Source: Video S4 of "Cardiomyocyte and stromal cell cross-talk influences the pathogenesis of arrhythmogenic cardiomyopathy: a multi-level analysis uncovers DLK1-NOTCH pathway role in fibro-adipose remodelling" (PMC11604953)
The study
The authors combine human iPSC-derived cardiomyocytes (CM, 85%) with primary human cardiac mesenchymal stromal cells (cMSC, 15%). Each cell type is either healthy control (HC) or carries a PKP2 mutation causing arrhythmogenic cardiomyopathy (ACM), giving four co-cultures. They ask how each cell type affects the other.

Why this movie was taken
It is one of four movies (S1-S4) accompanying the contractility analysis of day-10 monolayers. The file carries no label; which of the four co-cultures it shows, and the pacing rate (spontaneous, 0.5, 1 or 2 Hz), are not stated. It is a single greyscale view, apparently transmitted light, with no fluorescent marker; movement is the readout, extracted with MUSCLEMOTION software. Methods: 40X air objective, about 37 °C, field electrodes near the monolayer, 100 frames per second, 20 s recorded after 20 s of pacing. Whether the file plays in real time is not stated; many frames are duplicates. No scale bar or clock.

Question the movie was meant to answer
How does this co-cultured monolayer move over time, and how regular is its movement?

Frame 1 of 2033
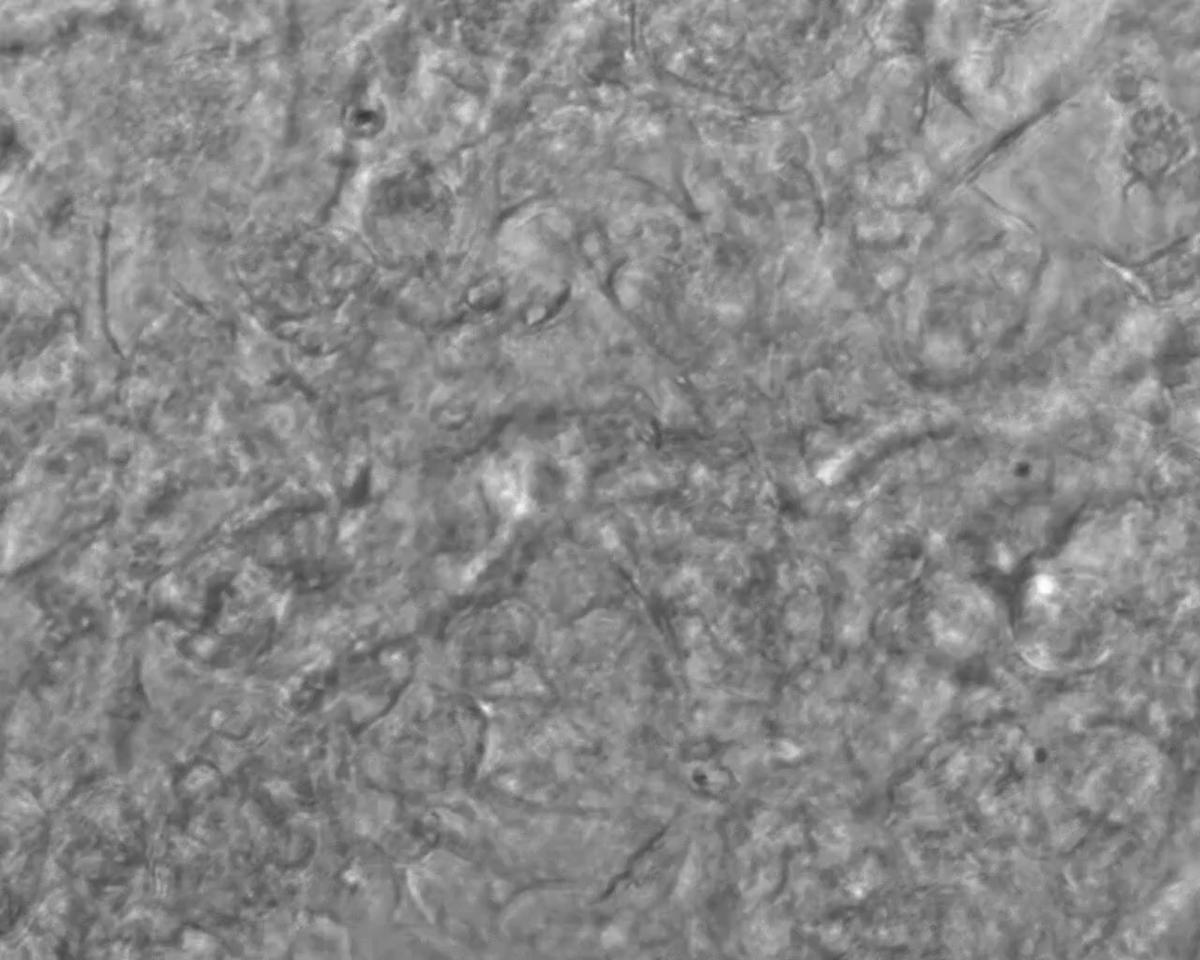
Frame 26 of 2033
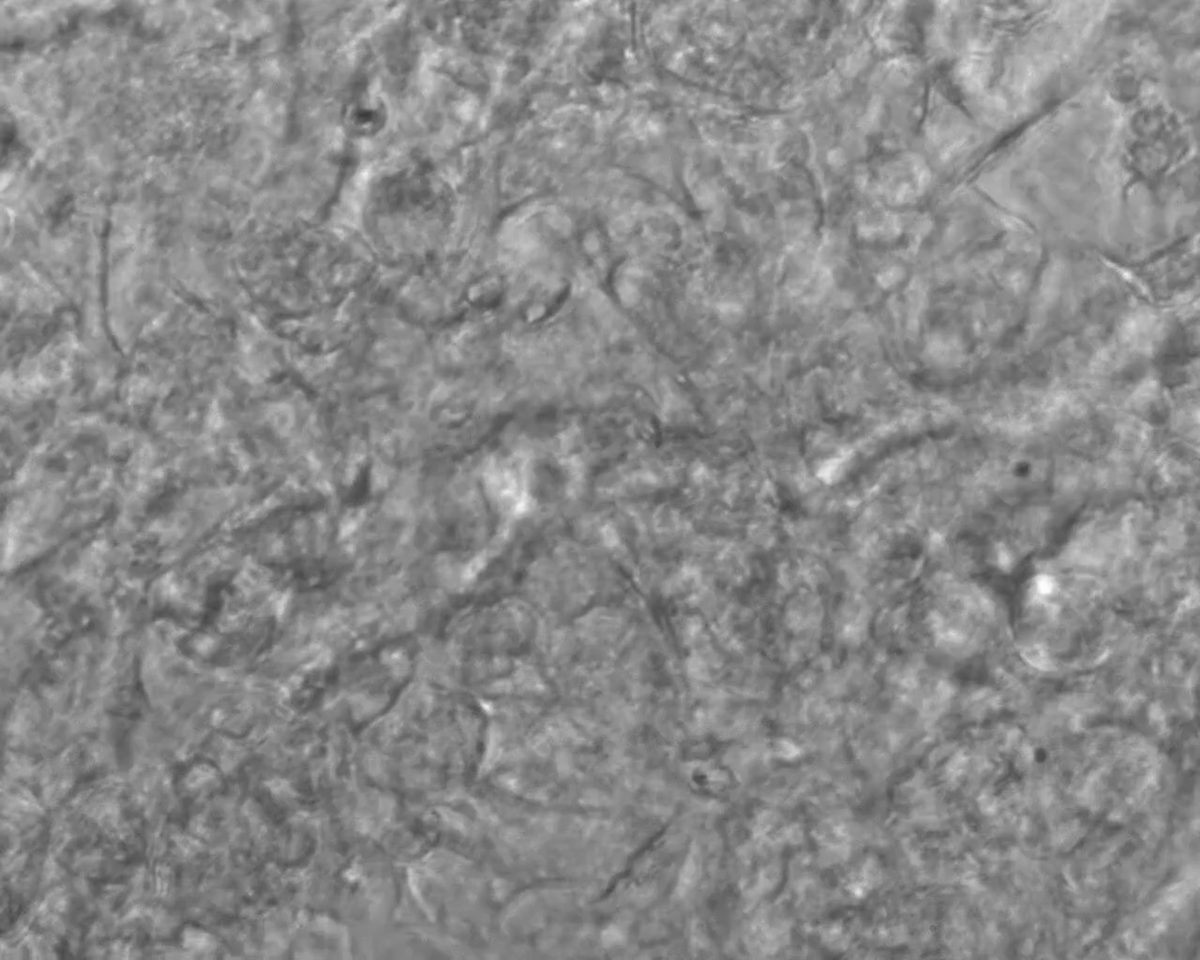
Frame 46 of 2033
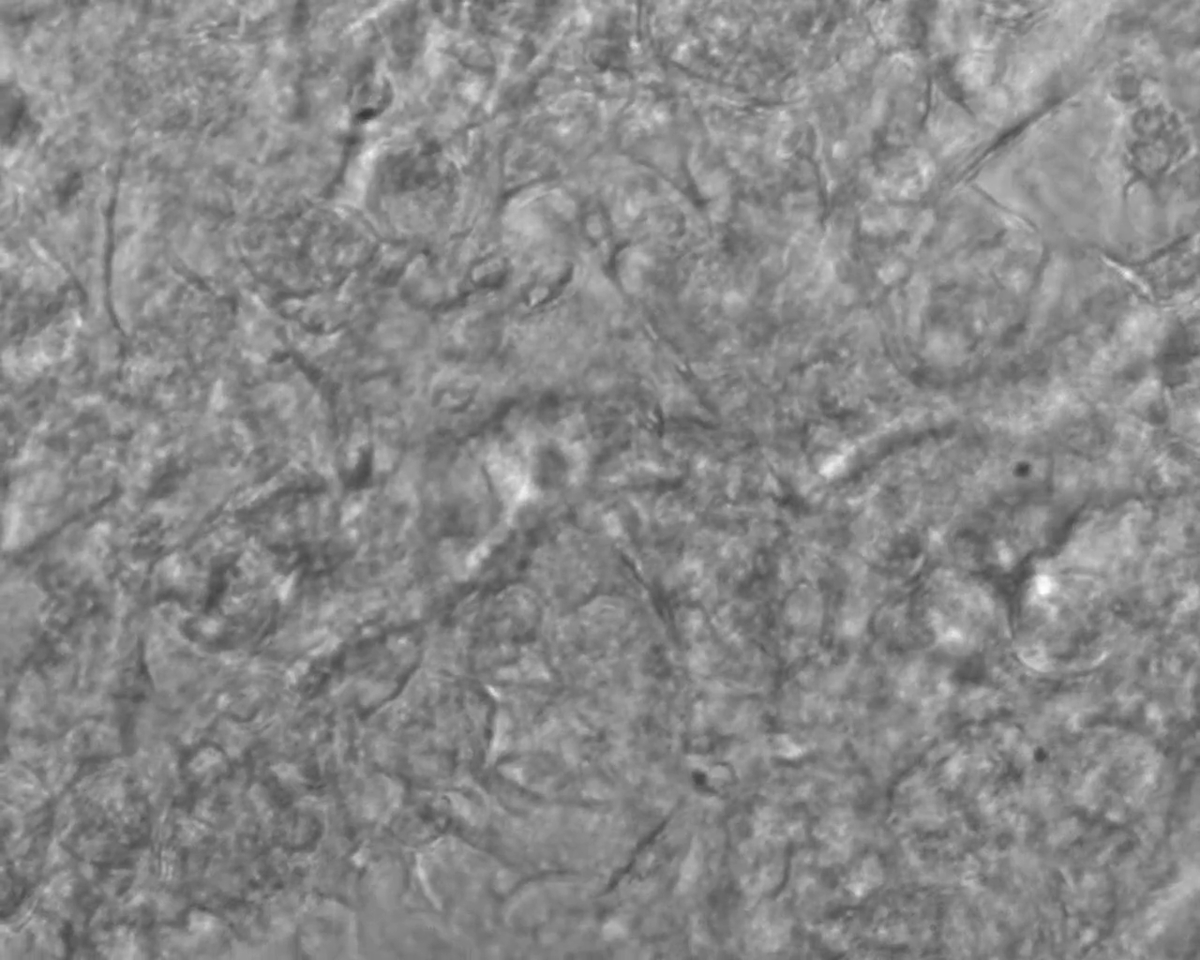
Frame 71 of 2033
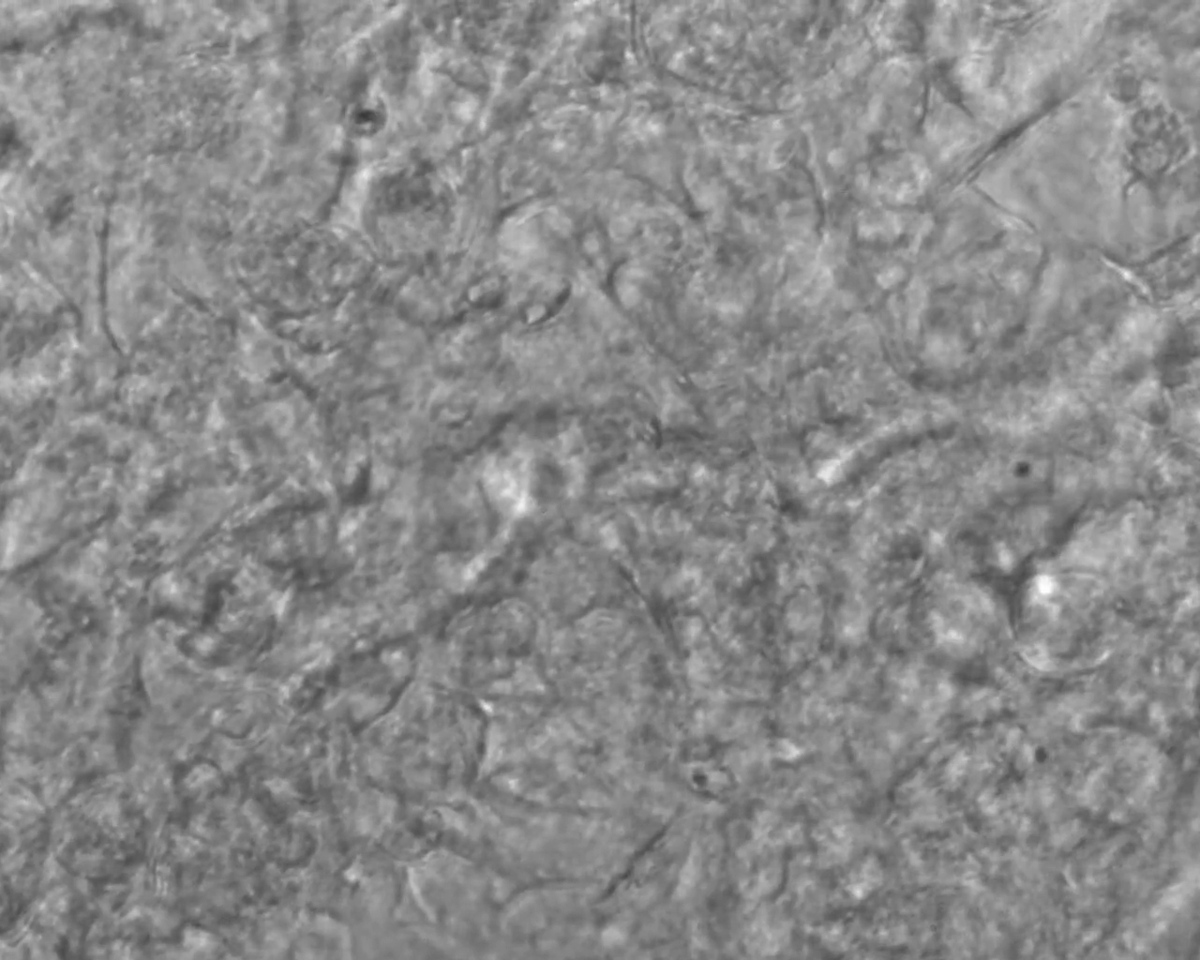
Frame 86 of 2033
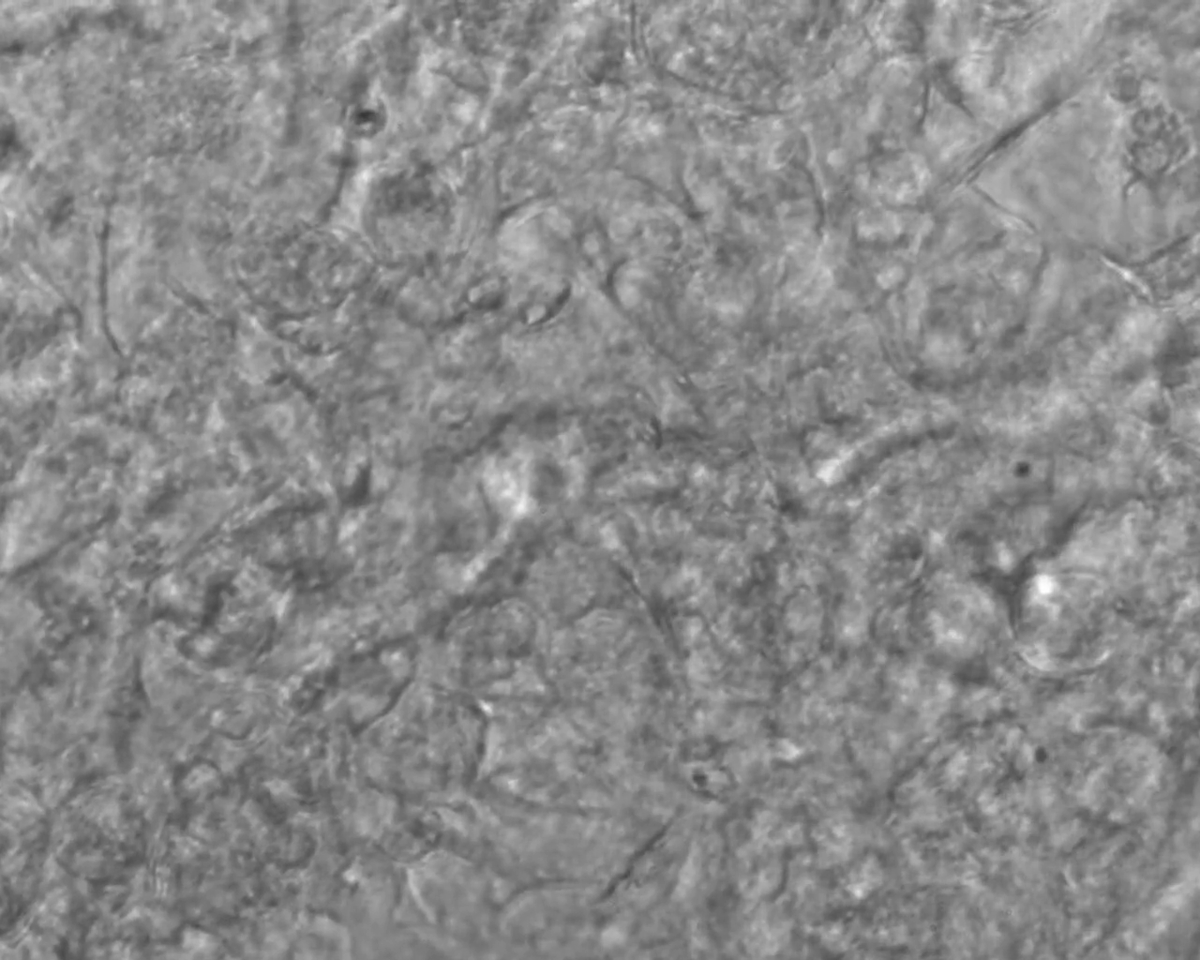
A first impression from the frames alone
The second pulls fit a hidden clock of about 99 frames that seems to succeed only when it falls late enough after a main beat. Frames, from times in the notes: second peaks near 441, 741, 933, 1033, 1433, 1725 and 2021 all lie within about 5 frames of one grid with a period near 98.75 frames. Extending that grid to the single beats (main onsets near 25, 122, 219, 316, 523, 615 and 819) puts the missing second peaks only about 17 to 26 frames after main onset. Where a second pull occurs, its peak comes about 33 frames or more after main onset. The grid therefore sorts the early single and double beats, including the single beat near 615. Inference: two rhythms may compete, for example an electrode stimulus or a second focus near 1 Hz against an intrinsic pacemaker, with capture only after the refractory period. That would be parasystole or intermittent capture, not aftercontraction. Caution: the fit is post hoc, and after 899 the regular main beat makes alignment almost automatic, so the real support is a few early events.

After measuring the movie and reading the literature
"Extra" heartbeats keep the pacemaker's time
In one movie that matches the paper's example of aftercontractions, 12 of the 14 second pulls recur every 99.5 frames (the other two fit only if some frames are missing), the same period as single beats in the paper's other three movies, so they are most likely beats triggered by the 1 Hz stimulator while the larger first pulls are the sheet's own faster rhythm.

Cardiomyocyte sheets can beat by themselves. If they beat slightly faster than an external stimulator, most stimuli meet tissue that has just contracted and do nothing; only those arriving after recovery produce a contraction. Such a beat closely follows a spontaneous one and can look like an aftercontraction, the mechanical sign of abnormal calcium release. I think this movie shows that look-alike. There is no stimulus record or voltage, so capture itself is inferred.

The sheet makes 21 main pulls and 14 smaller second pulls. Outside one gap, 10 of 10 single-cycle second-pull intervals are 99.4-99.6 frames. Eight consecutive ones fit a clock to 0.06 frame, against 1.2 frames for their main pulls. Three of three companion movies beat singly at 99.46-99.60 frames, so 99.5 frames is evidently the 1 Hz stimulus. Main pulls keep a different period: 91-97 frames early (n = 6) and 98.22 +- 0.19 later. After the two early doubles the main interval stretches to 115 and 112, as a reset would give; after the third it is only 102.

Two alternatives were fitted. A delay set by the previous main interval fails (r = -0.17). A delay set by the pause since the last second pull imitates a clock perfectly in the late stretch, but predicts the early doubles one or two whole cycles too soon.

Several results limit the claim. The first reader's 98.75 came from missing frames: a gap near 1641 is clear, and the published trace shows the same short interval. A second near 826 is less certain, because a truly shorter beat fits almost as well. With it, the clock predicts the two early second pulls within 1-3 frames; without it, it misses by 5. Sorting single from double beats is weak evidence, since most random phases do it. Paced beats in movie S3 scatter nearly as much as the main pulls here, so jitter alone proves nothing. Motion patterns do not separate the pulls. The shortening return interval is unexplained.

The paper plots the same recording, by eye, as its 1 Hz double-mutant example with aftercontraction in red, and defines aftercontractions as signs of spontaneous calcium release, while listing failure to follow pacing separately. Its 0.5 Hz trace of the same monolayer beats faster than paced. I found no timing against the stimulus. The physiology is known from hiPSC-cardiomyocyte spheroids (PMC12900431). What is new is this single case. Overlaying the stimulus record would settle it.

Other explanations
1. True aftercontraction launched by the preceding main beat, about 4%. For: smaller, follows a main pull, fuses early. Against: delay varies from 29.5 to 39.4, unrelated to the previous main interval (r = -0.17, p = 0.63, n = 10); that model misses the three early doubles by 8-12 frames.
2. Reset model: delay set by the pause since the previous second pull, about 2%. In the late stretch it CANNOT be separated from a clock: slope -1.009 +- 0.007, intercept 100.1 +- 0.5, SD 0.08 (n = 10). Against: it needs slope -1 and the pacing period by coincidence, and misses 734 and 928 by 201 and 95 frames (about two cycles and one), because it has no clock running through single beats.
3. A second biological focus near 1 Hz, about 3%. Motion patterns cannot tell (cosine 0.999). Against: same period as three other cultures.
4. Main pulls paced, second pulls spontaneous, under 1%: main period 98.22 +- 0.19 and early intervals 91-97.
5. Missing frames create the doubles: rejected; they explain only the short intervals.
6. Doubles follow short preceding cycles: doubles 80.9, 92.7, 93.0; singles 91.3-114.8; p = 0.26, undecided.
7. Late main pulls are rebounds from paced beats: not excluded; second pulls would still be the paced ones.

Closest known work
PMC12900431 (opened at passages), nearest: phase response curves and entrainment of hiPSC-CM spheroids under periodic light. Same: early stimuli have little effect or prolong the cycle, later ones past a discontinuity trigger a beat; parasystole model with refractory block. Differs: spheroids, optical stimuli, voltage recorded, no PKP2, no aftercontraction scoring. Left as new here: one published trace presented with aftercontractions whose second pulls keep the pacing period.
PMC5072719 (opened at passages): CPVT hiPSC-CM at 0.5-1 Hz, triggered activity scored with stimulus marks drawn on the trace, the check missing here.
PMC11604953 (source, opened): same trace, read as aftercontraction.
PMC7511828, PMC4452796: search abstracts only.
No search hit described captured stimuli scored as aftercontractions; six searches of titles and abstracts cannot exclude one.

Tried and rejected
Spatial test of two sources: block displacement fields identical (cosine 0.998-1.000), uninformative. Random-delay test for the two early second pulls: chance 0.16, weak. Phase-sorting test in a check used a grid that began too late and is invalid; redone in a check, where it is weak. Jitter as proof that main pulls are unpaced: dropped, because S3's paced beats are nearly as jittery. A file-wide 98.75 grid without gap correction: rejected. Preceding-interval rule for doubles: p = 0.26, undecided.

